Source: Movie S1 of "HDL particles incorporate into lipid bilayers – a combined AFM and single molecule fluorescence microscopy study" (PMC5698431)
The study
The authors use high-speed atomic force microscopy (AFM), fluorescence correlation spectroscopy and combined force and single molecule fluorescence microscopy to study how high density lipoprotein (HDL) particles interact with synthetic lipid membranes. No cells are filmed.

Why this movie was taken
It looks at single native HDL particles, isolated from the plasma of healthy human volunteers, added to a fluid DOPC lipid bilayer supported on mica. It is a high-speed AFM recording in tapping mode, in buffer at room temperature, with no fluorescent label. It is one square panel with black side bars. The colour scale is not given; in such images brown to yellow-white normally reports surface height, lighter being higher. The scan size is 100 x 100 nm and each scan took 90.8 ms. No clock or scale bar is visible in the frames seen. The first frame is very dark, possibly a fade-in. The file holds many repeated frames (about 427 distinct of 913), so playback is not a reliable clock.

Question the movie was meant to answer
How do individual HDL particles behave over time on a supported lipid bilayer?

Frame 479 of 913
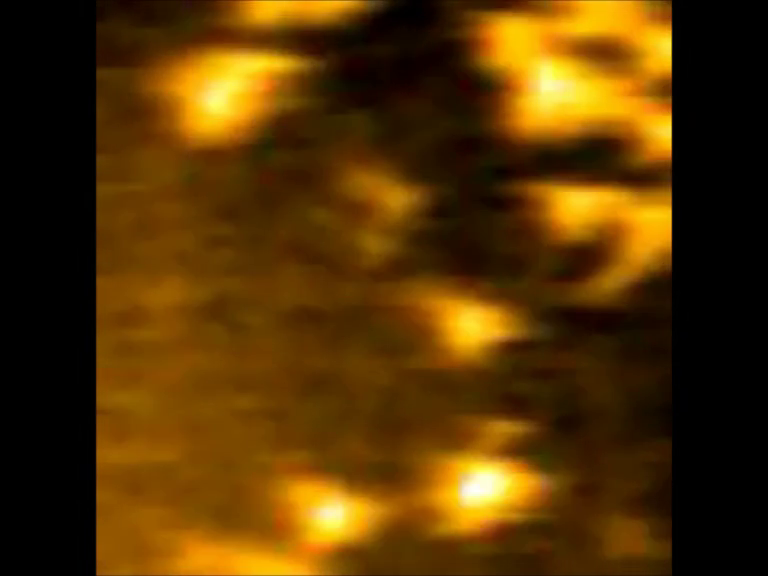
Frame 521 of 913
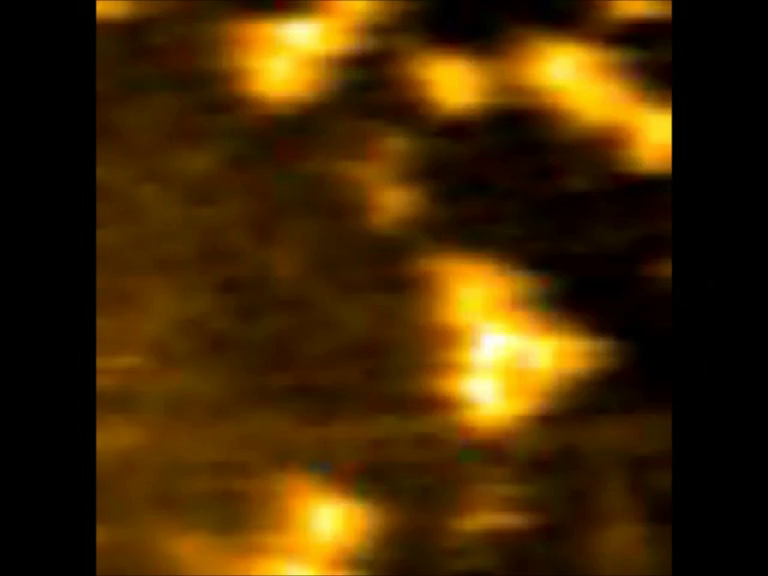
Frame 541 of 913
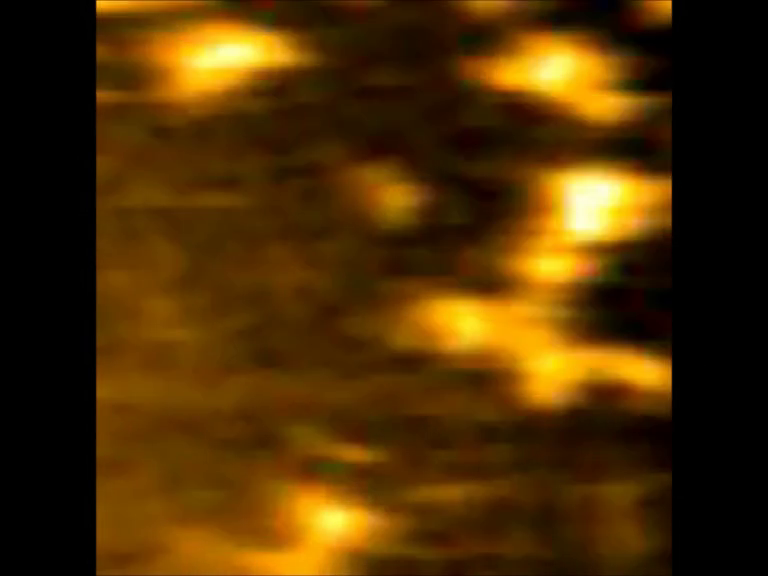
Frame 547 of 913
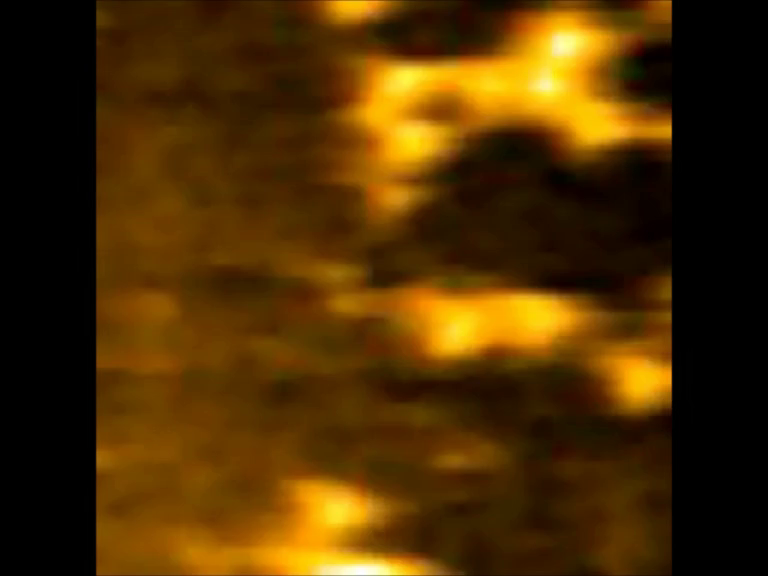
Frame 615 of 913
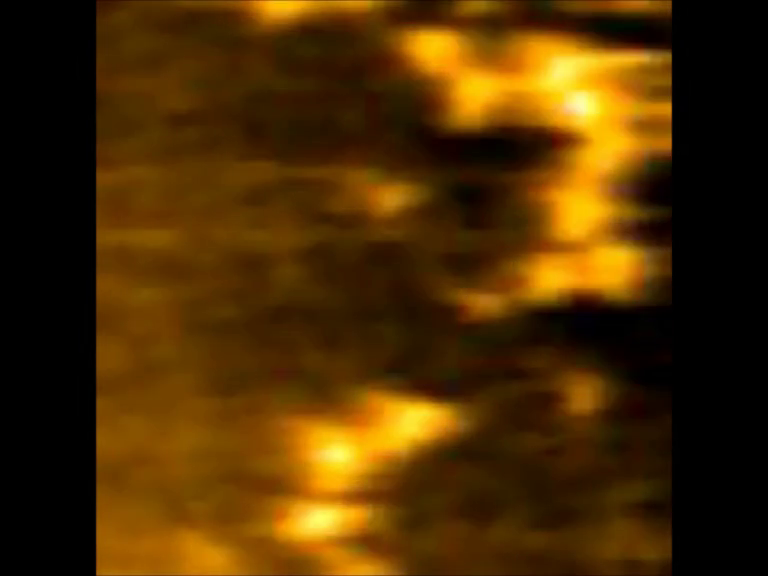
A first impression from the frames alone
One HDL particle loses about 40 per cent of its contrast in one scan, in place and without a neighbour, then stays low. Seen: after holding at full height since the start, the particle is full height at 445 and low from 447. Its centre stays within about 2 nm, and the nearest neighbours are about 25 nm away. It is still a low feature at the same spot through about 740, often as a neighbour's shoulder at the end. The left-hand lower particle keeps its height across the step, which argues against a tip change. Inference: a single abrupt transition such as partial insertion, collapse, loss of core lipid, or loss of the upper part leaving apolipoprotein. Exchange for a small HDL within one scan is an alternative. If it is a delivery step, HDL unloads in an all-or-none event without a receptor and the remnant stays behind. Crowd chains docked on this particle before the step but had let go by then.

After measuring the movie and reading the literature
One HDL particle abruptly loses half its height
One of five HDL ("good cholesterol") particles that were followed while held still on an artificial membrane dropped between two consecutive sampled scans to about half its contrast and left a narrower low stump at the same spot for at least ten seconds; why it did so is not tested.

What could not be tested comes first: calibrated height, composition and dependence on tapping force are all missing, so the cause is open, and this is 1 event among 5 held particles in one movie.

HDL carries cholesterol in blood. The source paper argues that HDL sinks into a receptor-free bilayer on contact, because particles stand 4.0 nm above the bilayer against 7.4 nm on mica. That compares populations. The event here is one particle changing in time.

The observation holds. The particle keeps constant contrast until frame 445 (188 +/- 11) and is at 104 +/- 9 from 447 to 665. The step of -94 is twice the next largest drop. The centre stays within about 1.3 nm and the footprint narrows. The lower-left particle, edge sharpness and other peaks show no matching lasting step. The loss is 38-45% of contrast, depending on how colour is read.

Two tests speak for a remnant. When particles left three other held sites, the spot fell to 3-5, against 94 here. And full-height particles that arrive later dock about 7 nm or more away; in 0 of 234 sampled frames does one sit within 3 nm of the spot, while the low feature persists to about 897. A mere seat for HDL should have been occupied again. So the idea that a whole HDL left a fixed bump is now unlikely (about 10%), though one such bump does exist elsewhere.

Figure 2A, matched by eye to near frames 55-57, shows this particle at roughly 3.5-4 nm. It was therefore probably already 'incorporated' before the step. A later state near 2 nm is inferred, and the paper's height histogram shows no separate class there.

I favour a sudden change of the particle itself, by loss of a part or deeper sinking (about 55%); the movie cannot separate these. Exchange for a smaller particle within one scan (about 25%) stays open: a faint mobile object was near the site at 445, before the step, and frame 446 was not available. The streaks in 447 are the second strongest of 130 clear scans but prove nothing for the same reason. The tip may have been the trigger.

The paper's text, Fig. 2, Fig. S2 and supplement do not report the step, and ten searches found none elsewhere, nine of them distinct calls listed here. Nothing shows cargo delivery, so 'all-or-none unloading' is a guess. Raw height and volume traces of all held particles, with labelled protein and lipid, would decide it.

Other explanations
1. Exchange in one scan: the full HDL leaves and a smaller HDL or lipid-poor apolipoprotein takes its place. About 25%. For: native HDL is heterogeneous (established); faint mobile objects at 441-451; smaller footprint. Against: same position within about 1.3 nm, no empty scan sampled. Frame 446 was not available. 
2. Unmasking: a fixed low object was always there and the whole HDL left it. About 10%, lowered after a check. For: one permanent low bump exists elsewhere (136,24 px, contrast about 60); it would explain the pinning. Against: 0 of 234 later sampled frames show an HDL seated within 3 nm of it, though full-height particles dock beside it for much of 690-913; and the target was not clearly taller than other particles (about 188 against about 173-185). 
3. Tip-forced change: a possible trigger of the main explanation, not a separate outcome; not testable here. Low-force settings reported and about 200 scans without change before argue mildly against. 
4. Tip, feedback, levelling or display change: about 2%. 
5. Something else not thought of: about 8%. 
Loss of material and deeper sinking cannot be told apart and share the 55%.

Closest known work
Nearest: PMC5698431 (the source, opened). Same particles, bilayer and movie; HDL stands lower on DOPC than on mica as a population, and apoA-I and cholesterol dye no longer move together after fusion with vesicles. Left as new: one already-lowered particle changing height in time, in one step, with a remnant (n = 1). 
PMC5547137 (opened, passages): HDL on supported bilayers by neutron reflection and QCM-D; 26% exchange, 2-6% HDL coverage left after washing. Partial exchange with some lipoprotein left, but ensemble only. 
PMC8622984 (review, opened, passages): lipoproteins fuse with membranes and transfer cargo; cryo-EM snapshots; no step in time in the passages read. 
PMC10222575 (opened, passages): AFM heights of HDL on glass, static. 
PMC11677176 (opened; AFM words hit only its reference list): fluorescence study of HDL binding and transfer. 
PMC5006797 (listing only, not opened): HDL remodelling in solution to small species. 
The same group's 2019 Nano Letters paper on LDL is cited but did not come up in the searches, so was not checked.

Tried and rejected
Tip or feedback change: rejected by the lower-left particle, edge sharpness and other peaks. A real global dip near frame 385 appears in both particles, so the control can detect one. 
Slow decline: rejected, both plateaus are flat. 
The same particle sliding away: no extra full-height particle nearby in 447-451; the one at (111,79) px in 451 coincides with loss of the lower-right particle and is most likely that one. The upper crowd and field edges cannot be checked this way. 
Second step at the lower-right site after 519: a faint trace in a median image, but the time trace falls to background with brief visits, so a departure. 
My own first draft said a visitor covers the site at 690-717 and that it cannot be measured after 745: wrong. Visitors sit beside it and the centre keeps its low contrast to about 897. 
Streaks in 447 as proof of shed lipid: others as strong at 543-561, and 445 already high; not relied on. 
Low clusters at (136,24) and (75,13) px: fixed bumps present from early on.

